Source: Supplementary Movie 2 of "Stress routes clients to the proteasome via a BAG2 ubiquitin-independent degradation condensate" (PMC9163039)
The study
The authors use cultured human cells to ask where BAG2, a protein that works with the chaperone Hsp70, is found inside cells, and how its distribution responds to different kinds of stress, including hyperosmotic stress, heat, arsenite and proteasome inhibition.

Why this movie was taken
It is the live recording of the hyperosmotic stress test. The cells are SH-SY5Y neuroblastoma cells stably expressing BAG2 fused to the green fluorescent protein Clover, so green reports where the tagged BAG2 is and how concentrated it is. There is no other marker. Sucrose (125 mM) is added to the medium at 1 min, as printed in the frames, so the first frame is before stress. Single panel, live confocal imaging at 37 °C and 5% CO2. The printed clock (h:min:s) runs from 0 to about 11 min 52 s. Scale bar 10 µm.

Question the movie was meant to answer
Does the distribution of Clover-BAG2 in the cell change after sucrose is added, and if so how, how soon and where?

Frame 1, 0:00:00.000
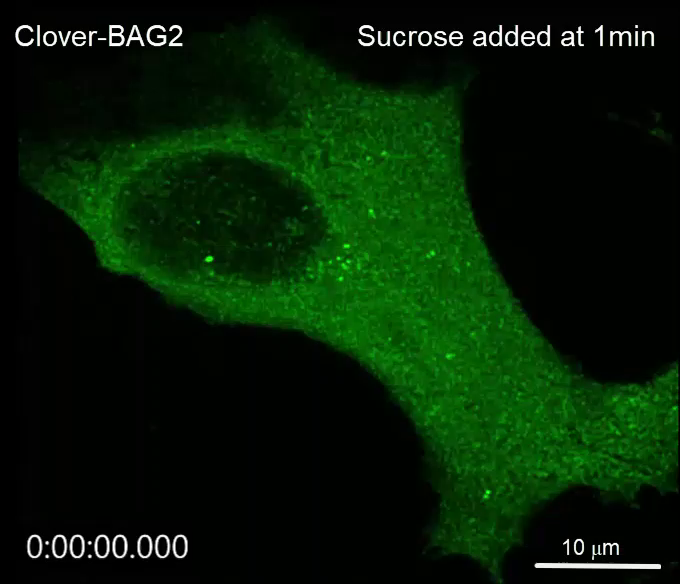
BAG2 is resting mostly as a dispersed cytosolic protein in this unstressed neuroblastoma cell. It is known from other work to be a dimeric co-chaperone that prompts Hsp70 to exchange ADP for ATP and release its client, and that restrains the Hsp70-associated ubiquitin ligase CHIP, so it helps decide whether a client is refolded or degraded. Clover-BAG2 fills the cell body and its broad extensions with a fine-grained, fairly even signal, while the oval nucleus stays much dimmer. A tagged dimer of roughly 100 kDa would cross nuclear pores slowly without active import, which probably contributes to that exclusion.

The protein is not perfectly uniform: a small cluster of puncta sits beside the nucleus, a few more are scattered through the cytoplasm, and one bright spot lies within the nuclear outline, either inside the nucleus or in cytoplasm just above or below it. These could be small assemblies, or tagged protein on vesicles or aggregates; one marker cannot tell.

Sucrose will raise external osmolarity by about 125 mOsm, drawing water out and crowding the cytosol. The test is whether BAG2 merely becomes more concentrated everywhere as the cell shrinks, or gathers into new foci while the surrounding pool is depleted.

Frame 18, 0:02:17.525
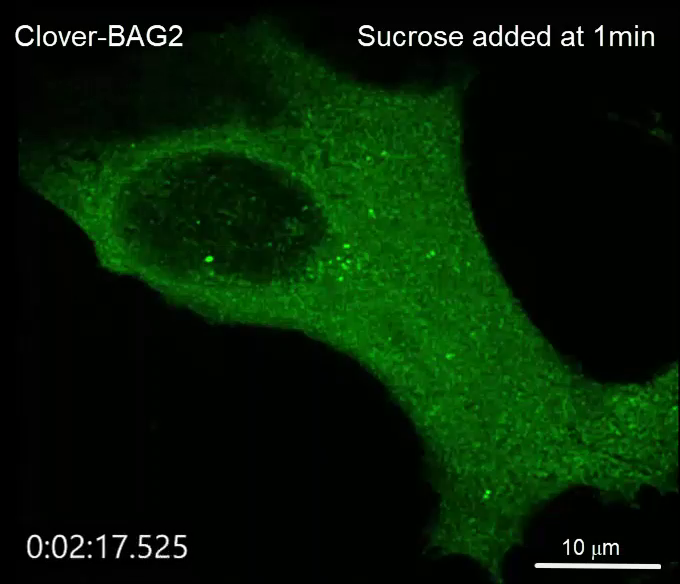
Clover-BAG2 has not yet been observed under stress, although the clock is about 77 seconds past the marked sucrose addition. Every frame so far repeats one and the same image, down to the finest grain, so what is shown is still the pre-sucrose cell: BAG2 dispersed through the cytosol, dim in the nucleus, with the same few puncta beside and over the nucleus.

The unchanged puncta and cell margins therefore say nothing about whether water has begun to leave the cell, whether the cytosol is becoming more crowded, or whether the puncta are anchored. In a living cell at 37 °C, small vesicles and assemblies would shift within seconds. Cultured cells usually begin losing water within seconds to a minute or so of an osmotic step, and in other cells many proteins condense on the order of 10 seconds after shrinkage begins (PMC7948973), so a fast response could already be under way unseen. No lag can be inferred from this interval.

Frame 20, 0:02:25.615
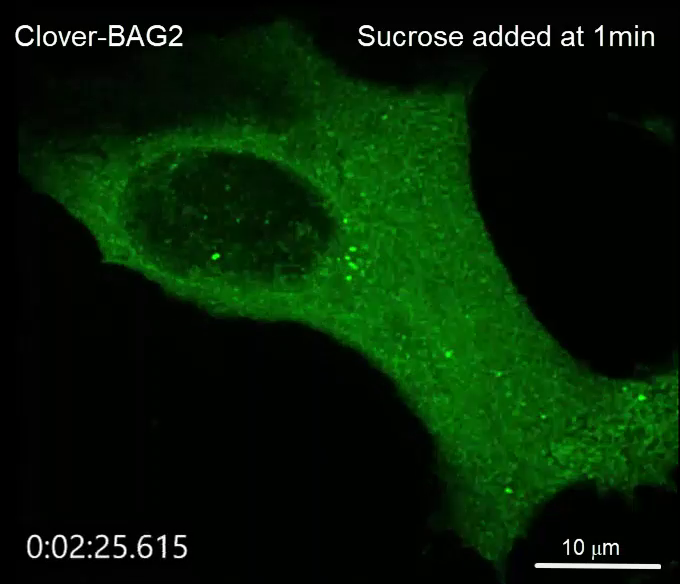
Clover-BAG2 is still mainly a dispersed cytosolic protein about 85 seconds after the marked sucrose addition, in what is the first fresh image since the unstressed one. The cell and nucleus have shifted together by about half a micrometre, and the perinuclear cluster and the spot over the nucleus travel with them; this looks like drift, perhaps from handling the dish, rather than migration or shrinkage. The nucleus keeps its size and stays dim, and the cytosol is only a few per cent brighter.

Among the cytoplasmic puncta there is turnover but no net gain: a few bright ones appear beside the nucleus and in the lower extensions, while others between the nucleus and the far edge vanish. Existing vesicles or assemblies moving through a slightly shifted focal plane would produce this, at any time since the first image. So there is no clear condensation yet. Other proteins in other cell types condense within about 10 seconds of an osmotic step (PMC7948973, PMC13043766); BAG2 here is either slower, needs stronger crowding, or the sucrose has not fully reached this cell.

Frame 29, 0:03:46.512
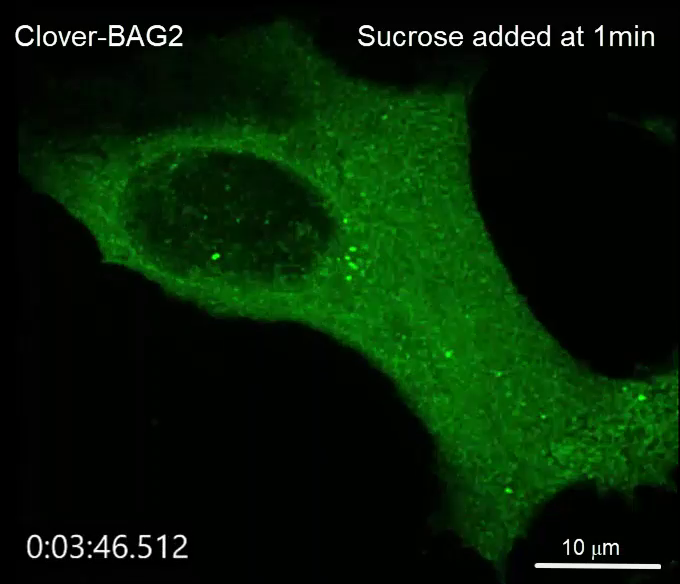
Clover-BAG2 is not newly observed over this 81-second stretch, which ends about 2 min 46 s after the marked sucrose addition. The image taken at 2:25 is simply held while the clock advances: the tagged protein stays dispersed in the cytosol and dim in the nucleus, every punctum keeps its place, and even the fine cytosolic grain is unchanged.

This is no evidence against a response, because diffusing protein and vesicles in a living cell would reshuffle that texture within seconds. Water loss, shrinkage or the first condensation of BAG2 could all be under way unseen. The dispersed state is therefore established only for about 85 seconds after sucrose, not for this later time, and any sudden change next may have built up gradually.

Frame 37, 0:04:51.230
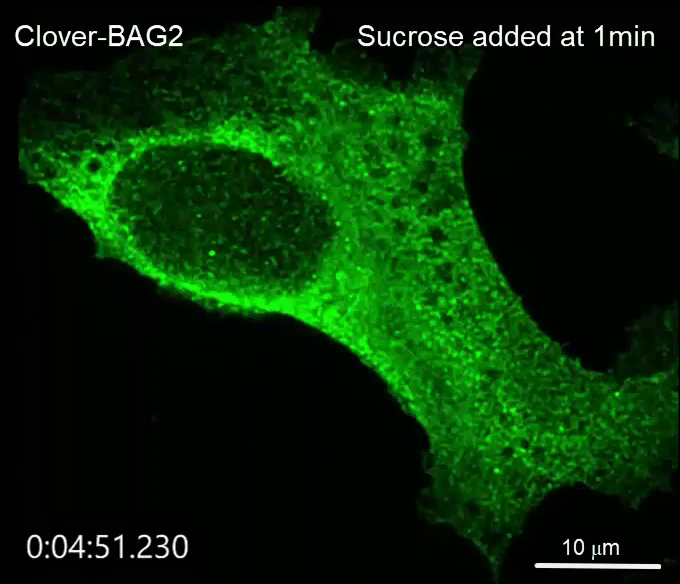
Clover-BAG2 has become more concentrated and more unevenly distributed by about 3 min 50 s after the marked sucrose addition. This fits water loss crowding the cytosol. The signal rises by about a quarter in the broad cytosol and by more around the nucleus, and the cytoplasm turns coarse and grainy, with the relative unevenness of the signal nearly doubling. The nucleus also brightens, by roughly half, but stays well below the cytosol, and its outline does not shrink. The margin below the nucleus sharpens but barely moves, so the cell has not clearly narrowed.

Thin cell edges and neighbouring cells also come into view, so the cell may have lost height or the focal plane may have moved closer to the substrate. Either would contribute to the brightening.

Round dark spaces now exclude BAG2. They are probably vesicles or other organelles outlined by the denser cytosol. The earlier perinuclear puncta are no longer distinct, while the spot over the nucleus persists but looks smaller. Many fine grains are brighter, but large round foci with a depleted surround are not evident, so condensation is possible but unproven. The previous fresh image dates from 2:25, so the change arose somewhere in the roughly two and a half minutes between.

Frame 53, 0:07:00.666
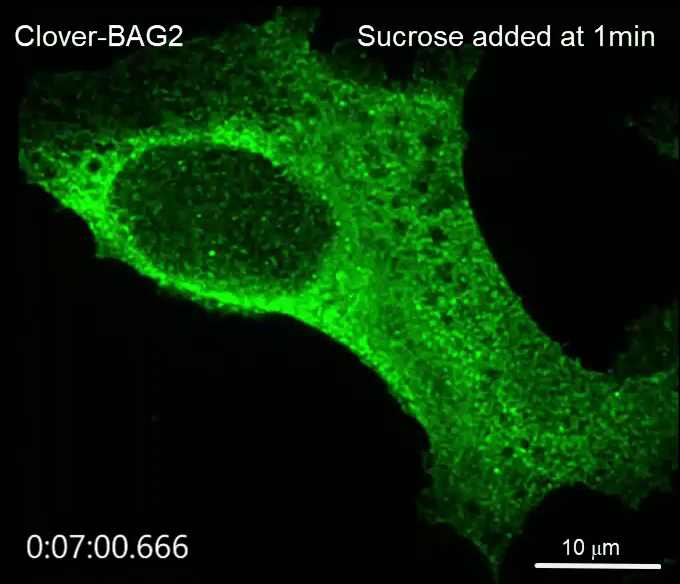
Clover-BAG2 shows no visible further change between about 3 min 50 s and 6 min after the marked sucrose addition. The tagged protein stays concentrated around a dim nucleus and coarsely grainy in the cytoplasm. The dark, BAG2-excluding spaces and the spot over the nucleus stay where they were, the margin draws in no further, and no large round foci emerge.

Taken at face value, this would suit a cell that has finished losing water and settled at a smaller volume, with neither volume recovery nor progressive condensation of BAG2. The movie cannot support that reading, because even single grains barely alter over 129 seconds, so one image is probably being held again. Small assemblies could therefore be forming, fusing or dissolving unseen. What remains is the single altered state seen at 4:51, which by itself separates neither crowding from condensation nor a plateau from a continuing response.

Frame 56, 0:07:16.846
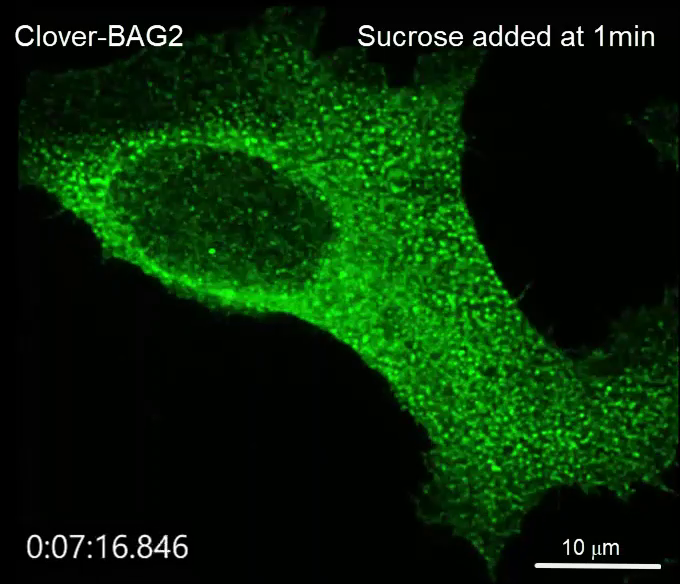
Clover-BAG2 has now gathered into many discrete foci, the clearest sign so far that sucrose makes it assemble rather than only concentrate. By about 6 min 17 s after the marked addition, roundish puncta of roughly half a micrometre or less fill the cytoplasm from the nuclear rim to the extensions, at well over one per square micrometre. They stand about twice as bright as their surroundings, compared with about one and a half times for the grains at 4:51. The cytosol between them dims by about a tenth in the broad regions and more around the nucleus, as expected if dispersed protein is feeding the foci. The nuclear area shows only faint fine specks, which could be sparse nuclear BAG2 or cytoplasm just above or below, and its persistent spot remains; assembly is predominantly cytoplasmic.

Foci arising throughout the cytoplasm suggest nucleation at many sites, probably condensation driven by crowding after water loss. Other proteins condense within seconds to minutes of hyperosmotic stress (PMC7948973), but this movie does not show whether these foci are liquid, and recruitment to vesicles remains possible. Many dark spaces disappear and fine edge fibres emerge, so a lower focal plane may contribute. The last fresh image dates from 4:51, so discrete foci could have formed at any time in the intervening two and a half minutes rather than in a sudden switch.

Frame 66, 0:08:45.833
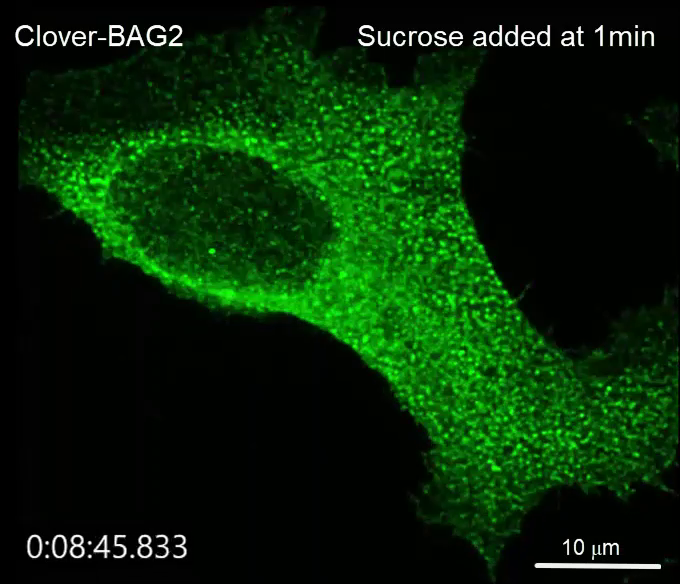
Clover-BAG2 gives no new information between about 6 min 17 s and 7 min 46 s after the marked sucrose addition, because the image taken at 7:16 is held throughout. The many small cytoplasmic foci, the nuclear outline and the cell margin all stay exactly where they were, and so do the finest specks.

Lasting foci would suit assemblies that stay stable while the cytosol remains crowded, but this stretch cannot show it. Nor does the stillness say whether the foci are solid, anchored or liquid. Other hyperosmotic condensates differ: those of ASK3 move about and fuse (PMC7921423), whereas those of the mRNA-decapping protein DCP1A are largely tethered to the endoplasmic reticulum and move little (PMC12262303). Either behaviour would be compatible with what is shown here.

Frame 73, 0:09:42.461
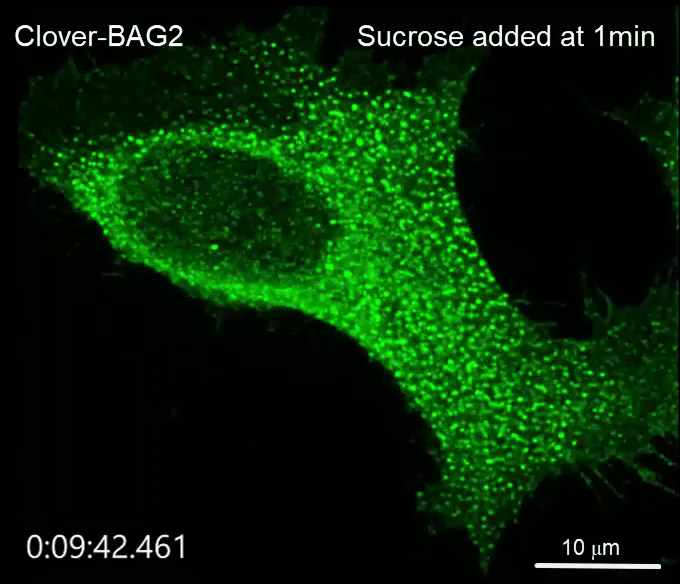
BAG2 foci have become rounder, somewhat brighter and sharper against their surroundings by about 8 min 42 s after the marked sucrose addition, without becoming clearly larger or more numerous. They still measure roughly half a micrometre or less, and about as many fill the cytoplasm as at 7:16. The cytosol between them is dimmer in the extensions and around the nucleus, as expected if the foci keep drawing in dispersed BAG2, but not in the broad region beyond the nucleus, where the level is about the same. This strengthens the case for condensation over simple crowding, but there is no sign of fusion or ripening. The nucleus still gains no comparable foci, and the spot over it persists.

The cell also appears to contract: its narrow end beside the nucleus draws in by up to about a micrometre, the facing margin across the cell moves inward by about half a micrometre, and the lower edge of the extension withdraws by up to about two micrometres, leaving fine, probably retraction, fibres. Opposite margins converge while the nucleus shifts only slightly, so drift alone does not explain it. Continuing water loss or retraction would suit this, though a focal shift could add to both the fibres and the sharper foci. The previous fresh image dates from 7:16, so these changes may have been gradual.

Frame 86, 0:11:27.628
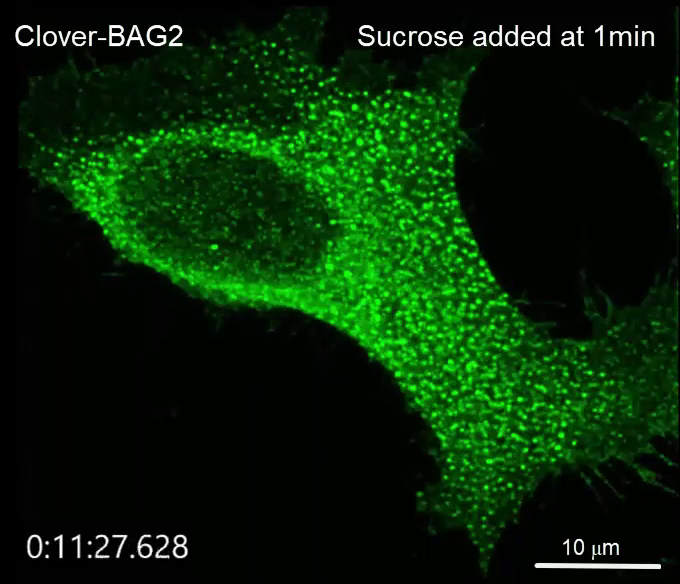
Clover-BAG2 gives no new information between about 8 min 42 s and 10 min 28 s after the marked sucrose addition, because the image taken at 9:42 is held over these 105 seconds. The bright cytoplasmic foci, the cell's margins, its retraction fibres and even the finest specks all stay put, and this stillness cannot show that assembly has finished or that the foci are solid.

Across the movie, the supported answer is that BAG2 shifts from a mainly dispersed cytosolic pool to many predominantly cytoplasmic foci. It is still dispersed about 85 seconds after sucrose, grainy by about 4 min, in discrete foci by about 6 min, and in slightly brighter, rounder foci of similar size and number by about 9 min. Condensation driven by crowding is the likely cause. Testing whether the foci are liquid would need recovery after bleaching or visible fusion, testing reversibility would need sucrose washout, and excluding vesicles would need a membrane marker.

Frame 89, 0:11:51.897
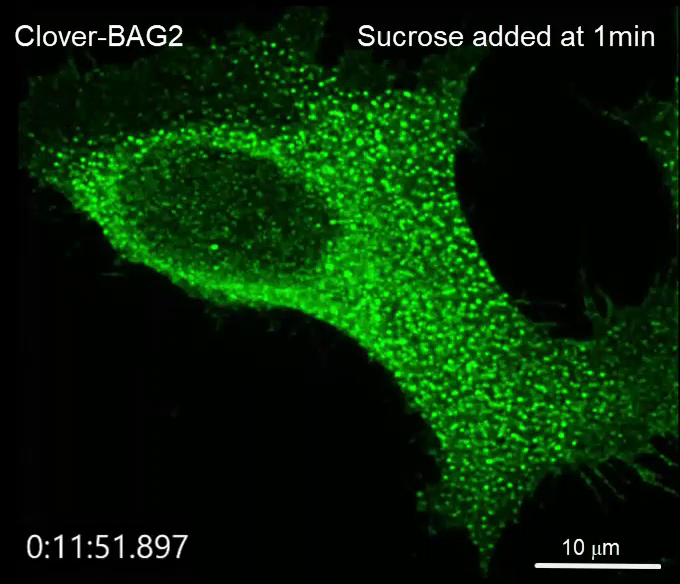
Clover-BAG2 ends the recording shown in cytoplasmic foci, but the picture on screen is still the one taken at 9:42, about 8 min 42 s after the marked sucrose addition. The foci, the dim nucleus with its spot and the cell margins all keep their places over these last 24 seconds, so the final two minutes of the clock hold no fresh observation.

BAG2 therefore shows no sign of dispersing up to 9:42, but adaptation could come later: mammalian cells recover their volume over minutes to hours after osmotic stress, and condensates of another protein, ASK3, decline over several dozen minutes (PMC7921423).

What the foci do is also open. They could concentrate BAG2 with Hsp70 and damaged clients, or hold it away from them; partner markers would be needed to tell. With one main cell and no unstressed control in this movie, the link to sucrose rests on timing.

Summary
BAG2, a co-chaperone that helps Hsp70 release its clients, begins as a mainly dispersed cytosolic protein, dim in the nucleus, with a few pre-existing puncta (0:00). The movie holds only five distinct images, about 2 min 26 s apart, each held until the next. At 2:25, about 85 seconds after sucrose, BAG2 is still dispersed. By 4:51 Clover-BAG2 is brighter, most of all around the nucleus, and coarsely grainy, with dark spaces that exclude it, as expected if water loss crowds the cytosol. By 7:16 it has gathered into many small cytoplasmic foci and the cytosol between them has dimmed. By 9:42 the foci are rounder and slightly brighter but similar in size and number, the pool between them is dimmer in the extensions and around the nucleus, and the cell margins have drawn in. Nothing disperses up to 9:42, the last fresh image.

Crowding probably pushes BAG2 past a threshold for assembly, and the foci then draw on the dispersed pool. Growth by fusion or ripening is not seen, and the stillness between images says nothing about focus mobility.

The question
Yes: Clover-BAG2 moves from a dispersed cytosolic pool into many foci, predominantly in the cytoplasm, from the nuclear rim to the extensions. The images at 0:00 and 2:25 show the dispersed state, 4:51 a grainy intermediate, 7:16 the first clear foci and 9:42 the sharpest pattern. Redistribution therefore begins between about 1.5 and 4 min after sucrose, and discrete foci form between about 4 and 6 min. Other proteins condense within about 10 seconds of osmotic shrinkage (PMC7948973), so this cell looks slower, unless sucrose reached it late.

The movie answers "whether" and "where" clearly for this cell, but "how soon" only to within about 2.5 min, and "how" only partly. A focal shift may exaggerate the contrast, and liquid behaviour, reversibility and vesicle association remain untested here. There is no unstressed control in this movie.

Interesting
1. The bright spot over the nucleus predates sucrose and persists, whereas the perinuclear puncta are no longer distinct by 4:51. BAG2 may occupy more than one kind of assembly. Confidence is low, since focus could hide the cluster. Z-stacks with nuclear, lysosomal and aggregate markers, plus bleaching recovery, would test this.

2. Dark, BAG2-excluding spaces appear by 4:51 and are fewer by 7:16 and 9:42. They could be vacuoles or endosomes responding to osmotic change, or organelles passing through a moving focal plane. Confidence is high that they appear, low about their cause. Membrane and fluid-phase dyes in z-stacks would separate these.

3. The nucleus gains no comparable foci, only faint specks, although its signal rises by about half by 4:51 and it should also lose water. Its BAG2 may stay below an assembly threshold, or a cytoplasmic partner may be needed. Some of the rise could be cytoplasm above or below the nucleus. Confidence is moderate in the pattern, low in the mechanism. Clover-BAG2 with a nuclear import signal, at matched concentration, would distinguish them; Clover alone would control for the tag.

